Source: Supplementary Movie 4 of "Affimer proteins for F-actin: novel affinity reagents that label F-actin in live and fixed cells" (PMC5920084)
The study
The authors took Affimers (small, synthetic, non-antibody binding proteins) from a phage-display screen against F-actin. They test whether these can serve as reagents for imaging the actin cytoskeleton, and compare them with the established live-cell probes F-tractin and Lifeact.

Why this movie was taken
It is one of five matching time-lapse movies, one per probe, of live B16 cells transiently expressing a fluorescent actin probe. The supplementary list gives this one as eGFP-Affimer 14 (eGFP fused to the N-terminus of the Affimer); the main text numbers the movies differently and would make number 4 F-tractin (Td-tomato fused to an actin-binding peptide), so the probe is not fully certain. The single greyscale channel is the probe's fluorescence. There is one panel, part of a cell, with no drug or stimulus mentioned. Zeiss 880 Airyscan confocal, 37 °C, one frame every 10 s, 30 frames; the printed clock runs from 0 to 4 min 49.9 s. Scale bar 2 µm.

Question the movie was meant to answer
Which structures does the probe mark in a living cell, and what, if any, changes in them over about 5 min can be followed with it?

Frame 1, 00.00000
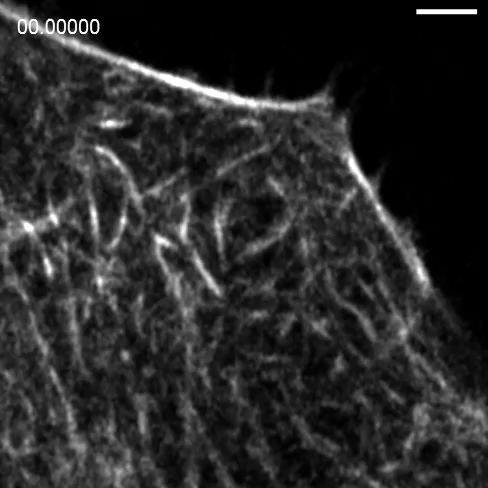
This is part of a B16 melanoma cell whose actin is read out by a fluorescent probe that binds filaments (listed as eGFP-Affimer 14, possibly F-tractin). Actin monomers polymerise into filaments that crosslinkers and myosin II organise into protrusive networks, contractile bundles and a cortical mesh beneath the membrane. Filaments constantly turn over, so a useful probe must mark these structures while letting them assemble, slide and disassemble; the next five minutes, with no stimulus mentioned, test what can be followed.

At the start, the cell concentrates F-actin in thick cables along two smooth, inward-curving edges that meet at a blunt corner. Edges of this shape elsewhere usually carry contractile bundles spanning between adhesions, so the corner is probably an anchor point, though neither adhesions nor myosin is labelled. Faint, thin spikes project from the corner and edges, either filopodia or retraction fibres; one frame cannot separate them. The cell shows no broad, bright lamellipodial band here, so this margin is probably not strongly protruding. Behind it, short straight and curved bundles, some meeting or crossing, lie in a fine mesh, with longer, fainter fibres deeper in the cell. The probe therefore reports several kinds of actin assembly at once, with the brightest signal where filaments are probably packed most densely.

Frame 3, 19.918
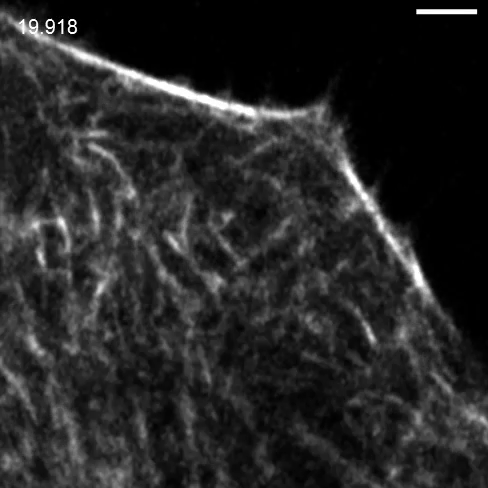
The cell keeps its edge cables while rebuilding the finer actin behind them within 20 s. Both cables persist as continuous bundles, but the margin draws inward by roughly 0.2-0.4 µm, most clearly along the edge leading to the corner. That fits contraction by myosin, although slackening of an anchor is also possible. A short bundle lying just beneath this edge stays nearly in place as the cable approaches, and the two now almost touch; whether they are fusing is unclear.

Deeper in, the long oblique bundle running toward the corner thins, breaks up and leaves only a short segment near the corner. Nearby short bundles tilt, shift and change partners, while one curved bundle remains recognisable. Severing and depolymerisation, sliding by myosin, or both could do this. The interior is also dimmer overall, so some fading may be bundles leaving the focal plane. The probe evidently does not freeze these bundles.

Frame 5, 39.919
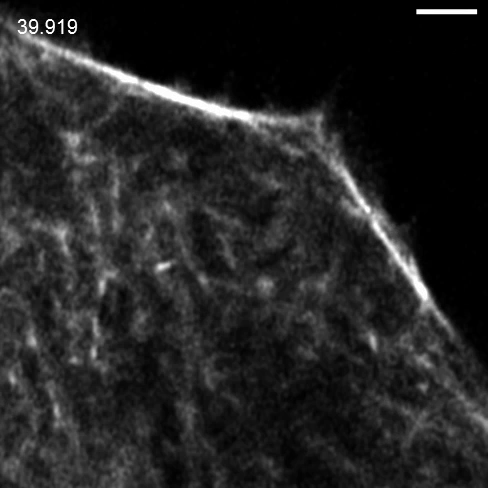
The cell keeps pulling this corner inward while its finer bundles turn over within tens of seconds. The corner recedes about another 0.4 µm but the adjoining edges only 0.1-0.2 µm, and the far end of the descending cable barely moves, so tension or anchorage probably differs along the margin. A faint spike remains outside as its base recedes, favouring a retraction fibre over a growing filopodium. The small bundle beneath the upper cable can no longer be told apart from it, as if incorporated, though resolution limits that reading.

Deeper in, the curved bundle fades at 30 s and is lost by 40 s. Another short bundle shrinks from its corner-facing end while its inner end stays put, which suggests local disassembly, although tilting out of focus could mimic it. A bright punctum appears where two bundles met; 10 s later a short rod lies about 0.8 µm away, perhaps the same actin cluster moving. General interior dimming and blurring, from focus drift or bleaching, may exaggerate these losses.

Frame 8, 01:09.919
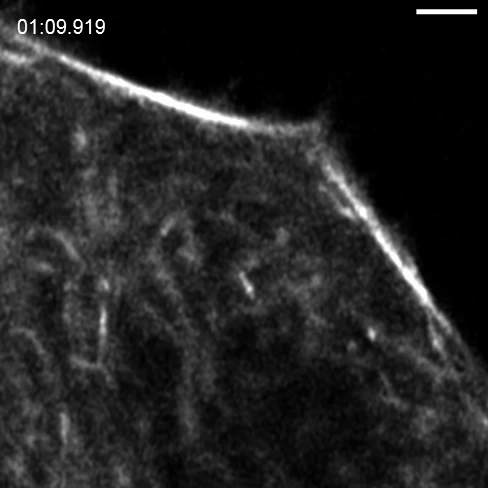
The cell keeps its two edge cables under apparent tension while rearranging the strands that join them. The corner recedes about another 0.3 µm with the upper cable, while the lower part of the descending cable again hardly shifts, supporting uneven anchorage. A strand bridging the two cables just inside the corner lasts until 50 s and is gone by 60 s. It may have disassembled or been drawn into a cable. Elsewhere the cables show their composite make-up: a second strand diverges at the far end of the upper one, and a short branch splays from the lower end of the descending one.

Interior bundles have mixed lifetimes. The rod seen at 40 s is gone 10 s later, whereas a straight bundle deeper in persists and becomes more continuous. A short rod appears at 60 s and may swing to a steeper angle by 70 s, perhaps turned by myosin or local flow. The brightest rod at 70 s is a different, steep one about 3 µm away, toward the descending cable, near where an oblique strand lay at 50 s but faded at 60 s, so strands may also re-form in place. New sharp rods make bleaching alone a poor explanation for the losses, though focus changes remain possible.

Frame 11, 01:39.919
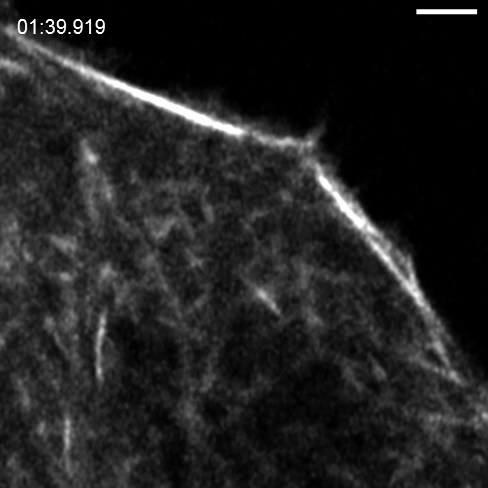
The cell continues to retract this corner while the lower margin still mostly holds. The corner moves inward about 0.6 µm, leaving a spike whose tip stays nearly in place, which further favours a retraction fibre. The lower stretch slips only about 0.1-0.25 µm in 30 s, so its anchorage is yielding slowly rather than failing. The upper cable straightens as the corner retreats, probably because tension or attachment there is changing.

The descending cable is remodelled from both sides. A strand lying just inside it closes up against it and is no longer separate by the end, consistent with bundling, while an outer strand parts from it by 90 s and stays near the old margin as the main cable moves inward by about 0.3 µm.

Deeper in, the bright steep rod nearer the descending cable is followed by a diffuse, nearly horizontal streak, then a sharp rod about 1.6 µm long, then a shorter oblique one. One swinging bundle or successive short-lived bundles would look alike at 10 s sampling. The straight bundle farther from the corner persists throughout, bowing slightly, so interior assemblies clearly differ in stability.

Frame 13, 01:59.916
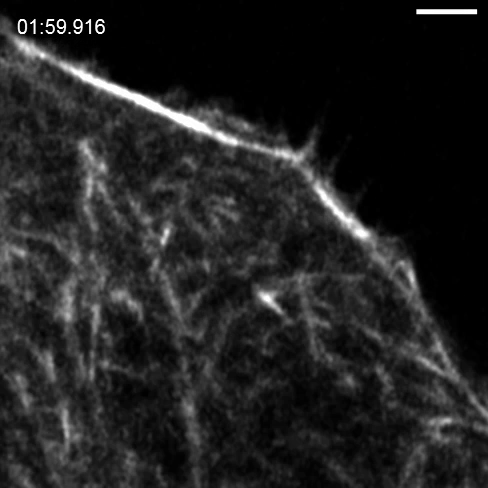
The cell goes on pulling the corner inward, by about 0.5 µm in 20 s, while the edge below a fork in the descending cable creeps only 0.1-0.2 µm, little faster than before. Above the fork this cable stays dense. Below it, the cable goes on dimming and frays into thin strands, one still at the old margin. Local unbundling or disassembly, perhaps after tension shifts, would explain this; a tilt out of focus is less likely because neighbouring fibres sharpen.

Outside the upper cable, a faint actin fringe now stands clear. Its outer limit stays in place while the cable withdraws from it, so it is probably cortex left behind rather than a ruffle pushed out. The corner spike lengthens mainly at its receding base.

Deeper in, the oblique rod stays put and brightens, meeting faint fibres, so not every short rod is fleeting. The long-lived straight bundle thins and weakens, probably through real filament loss. A long fibre gradually emerges between these two, by assembly or by entering focus.

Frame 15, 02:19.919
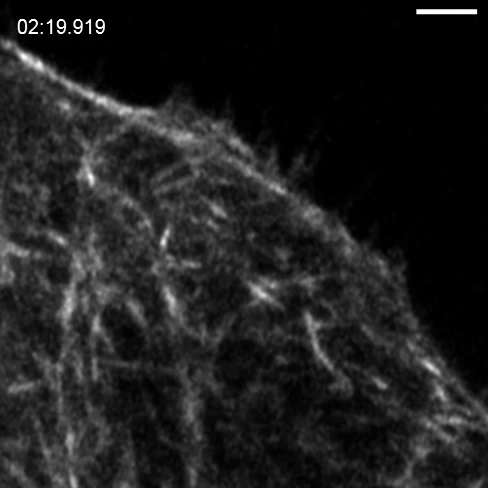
The cell abruptly loses the two-cable arrangement that has defined this margin. Until 2:10 the upper cable stays dense apart from a small gap like one seen briefly at 1:20, though the corner is already receding slightly faster, by 0.3-0.4 µm in 10 s. Within the next 10 s the cable dims and splits into diverging strands, the descending cable fades too, and the corner collapses inward by about 1 µm. The margin there changes from a tented corner to a rounded slope, as expected if an anchor released or the bundle yielded under tension. Unbundling, filament loss or myosin release could underlie this; a focus shift may add to the dimming but would not easily explain the splitting and the change of shape, and the deeper actin does not dim.

The fringe and short spikes beyond the cables mostly hold their position and stand out more, favouring cortex and retraction fibres left behind over active protrusion.

Just inside, two parallel strands sharpen and another connects the weakened cable to an inner junction, perhaps peeled-off or newly bundled filaments. Deeper, a curved bundle strengthens while two short rods persist, so the actin loss is concentrated in the edge cables.

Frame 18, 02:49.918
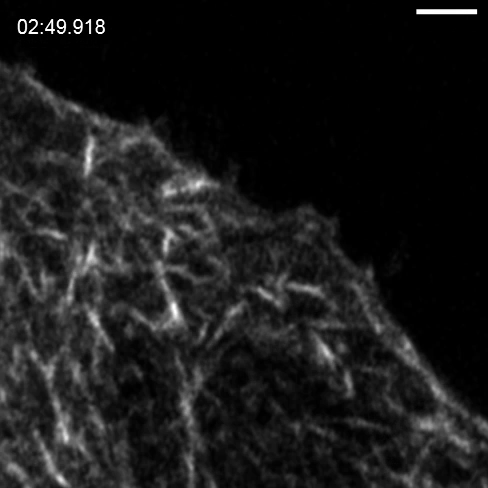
The cell keeps retracting after losing its upper cable, but soon finds a new holding point. The margin above that point withdraws by roughly 1.5 µm and the flank below by about 0.5-0.7 µm. A small stretch between them barely moves from 2:30, so it becomes a new corner, probably at a surviving or newly loaded adhesion. Interior rods stay close to their earlier positions, so this is local retraction rather than drift of the whole cell. The fringe and spikes left outside largely fade, by reeling in, detaching or leaving focus.

The cell also rebuilds bundles at the retreating edge. The two parallel strands look looped to the arriving margin at 2:40, and a short, dense bundle lies there by 2:50, probably through compaction and crosslinking. Below the new corner, separate strands draw together into a brighter edge bundle.

Deeper in, a new rod forms by 2:40, while the curved bundle straightens and then breaks into two segments, consistent with severing or local disassembly. Tension is probably being redistributed through a network that is still turning over.

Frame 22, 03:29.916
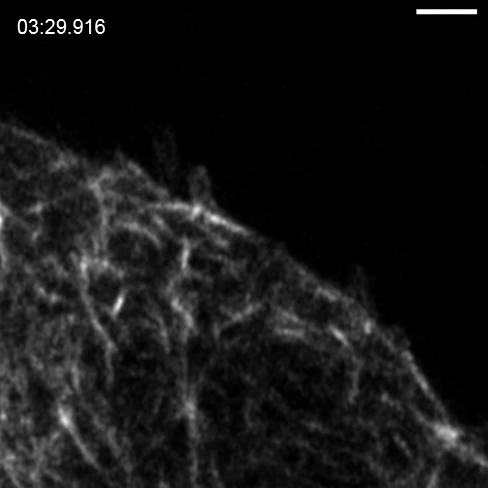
The cell loses the holding point it had just gained. The new corner stays tented through 3:10, then flattens within 10 s; by 3:30 the margin there lies about 1.8 µm inward. A second point far along the upper margin gives way in the same interval, retreating by roughly 1 µm. Near-simultaneous release suggests shared tension, with load passing from one failing anchor to the next, though adhesions remain unlabelled. Faint spikes and loops persist near the former edge, again favouring retraction remnants.

The short dense bundle between these points sharpens into a straight rod by 3:10, then bends into a longer arc that becomes part of the smoothed edge. Lower down, diffuse strands condense into a bright node where the edge bundle ends, perhaps a new focus of load.

Deeper in, the long steep bundle links up with the central fibre by 3:10, then kinks and weakens as the margin arrives, consistent with buckling as tension is lost, plus some disassembly. A separate short rod appears at 3:20 and persists, so assembly continues during retraction.

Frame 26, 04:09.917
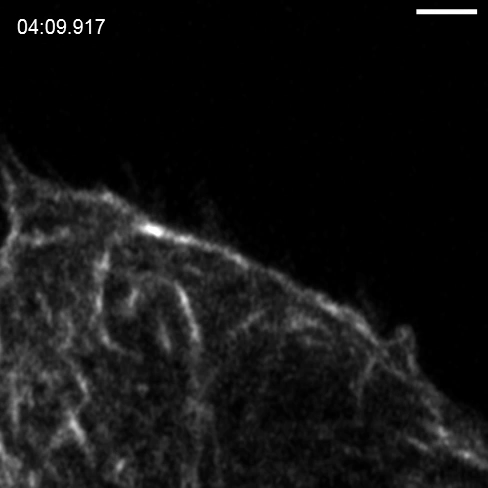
The cell keeps retracting above but stops, and begins to reverse, lower on its flank. The upper margin draws in by about 0.4-1.1 µm over 40 s while reassembling a continuous edge cable. The arc first blurs into overlapping strands, is two dense segments by 4:00, then becomes one smooth cable with a bright focus by 4:10, probably by overlap, crosslinking and myosin-driven compaction. At the far end of the upper margin, a tented corner and steep cable appear from 4:00, with cell-free space beyond by 4:10. The cable therefore probably belongs to the opposite edge of a narrowing lobe, and load may have moved to this corner.

On the lower flank a small loop emerges from 3:50 and by 4:00 extends about 0.5 µm beyond the margin of 3:30, so it is probably a small ruffle or bleb-like protrusion rather than only membrane held back. The bright node farther down loosens into strands. By 4:10 a faint mesh has advanced about 0.3 µm outside them, so the margin there is now moving outward, not retracting.

Deeper in, the kinked central fibre is replaced by a smooth curved bundle, and the fragmented steep bundle beside it becomes continuous again. The short rod between them persists but shifts and fades. Interior bundles are therefore being rebuilt as well as lost, though focus may contribute.

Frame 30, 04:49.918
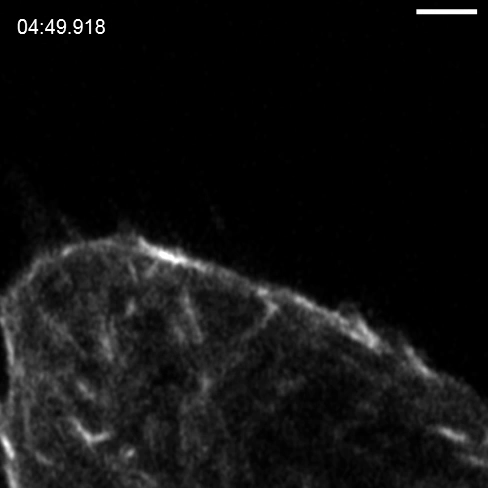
The cell loses the upper anchor too, but at the same time pushes its lower flank outward. The steep cable tilts inward by 4:30, and by 4:40 a smooth actin arc has formed inside the old tent, whose faint fringe mostly fades by 4:50. The contracting cortex therefore probably pulls away from trailing membrane before that is reeled in or leaves focus. The former corner retreats about 3 µm, but the dense cable beside it only about 0.6 µm.

The lower flank has advanced about 1 µm since 4:00, at 1.8 µm/min over the first 20 s and then more slowly. An even, fine actin mesh fills the new strip, while the old edge bundles stay nearly in place and become interior, so this is not a shift of the whole cell. The mesh lacks a bright leading band. It may be a weak lamellipodium or a pressure-driven bulge that gains cortex, perhaps helped by contraction above; a focus change is less likely because the edge moves progressively. The loop shortens by about 0.4 µm as the margin beside it fills in.

Deeper in, the steep bundle fragments by 4:20 and the curved one keeps only its straight limb, while a fibre joins the edge cable from 4:30 and stays linked, perhaps bracing it.

Over five minutes the probe reveals repeated retraction, cable rebuilding, bundle turnover and one late local advance. Without myosin and adhesion markers it cannot establish cause or exclude probe effects.

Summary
Actin filaments in this B16 cell form dense edge cables, a cortical mesh and interior bundles, presumably crosslinked, contracted by myosin II and held by adhesions, none of which is labelled. From 0 to 2:00 the cell draws a tented corner inward between two persistent cables, leaving thin spikes behind, while the lower flank only creeps. By 2:20 the upper cable has split into strands, the other has faded and the corner has collapsed. The margin holds at a new corner from 2:30, then loses it between 3:10 and 3:20. Strands at the edge are gathered into a continuous cable by 4:10, while another corner, tented at 4:00, is replaced by a smooth arc by 4:40. From 4:00 to 4:50 the lower flank reverses and advances about 1 µm, filled by fine mesh. By 4:50 parts of the upper margin lie about 6 µm inward and the cell is a rounded lobe. Interior bundles meanwhile appear, link, bend and vanish, some within 10-20 s, others lasting a minute or more. Tension released in steps, combined with continual filament turnover, would explain the retraction; the late advance needs assembly or pressure as well.

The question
The movie answers this partly. The probe marks edge cables, short rods, curved and long interior bundles, fine mesh and thin spikes, all visible at 0:00. It lets one follow stepwise retraction (0:00, 1:59, 3:29, 4:49), cable splitting (2:10-2:20), cable rebuilding (3:30-4:10), bundle turnover between consecutive frames and one local advance (4:00-4:50). That advance has no bright leading band, so labelling of a classical lamellipodium is hardly tested. Focus changes, such as the blurred interior at 1:09, limit what fading means, and 10 s sampling cannot separate moving rods from new ones. In the matching movies listed as Lifeact and F-tractin, the imaged cell area changes little over the same time, and in a bleaching movie listed as Affimer 14 a concave edge cable, its corner and many rods persist for over 3 min. Large retraction is therefore not inevitable under similar imaging, but these are single cells. Without a second actin marker or unlabelled cells, completeness of labelling and probe effects remain unknown, as does the probe's identity. If it is F-tractin, the reported bundling and impaired migration at high expression (PMC11809415) would matter.

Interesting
First, corners hold and then give way in succession (2:20, 3:20, 4:40). Load may pass from one failing adhesion to the next. The sequence is clear but the cause is uncertain. Paxillin imaging with traction force microscopy, plus laser cutting of a cable, would test it; probe-free controls at matched light dose would show whether retraction is induced.

Second, faint fringes and spikes remain outside the retreating cables (1:59, 3:29). The fringe beside the upper cable keeps its outer limit as the cable withdraws, so the cable may pull away from membrane that still carries some cortex. I am moderately confident that these are remnants, less so of separation. The loop and flank that move outward after 3:50 are different, and may be polymerisation-driven or bleb-like. A membrane dye with ezrin, Arp2/3 and adhesion markers would help.

Third, short, sharp rods of about 1 µm differ widely in lifetime, and some bend or change angle. They may be small actomyosin bundles or actin at membrane structures; I am unsure which. Faster volumetric imaging with myosin light chain and α-actinin, with and without blebbistatin, would distinguish these.

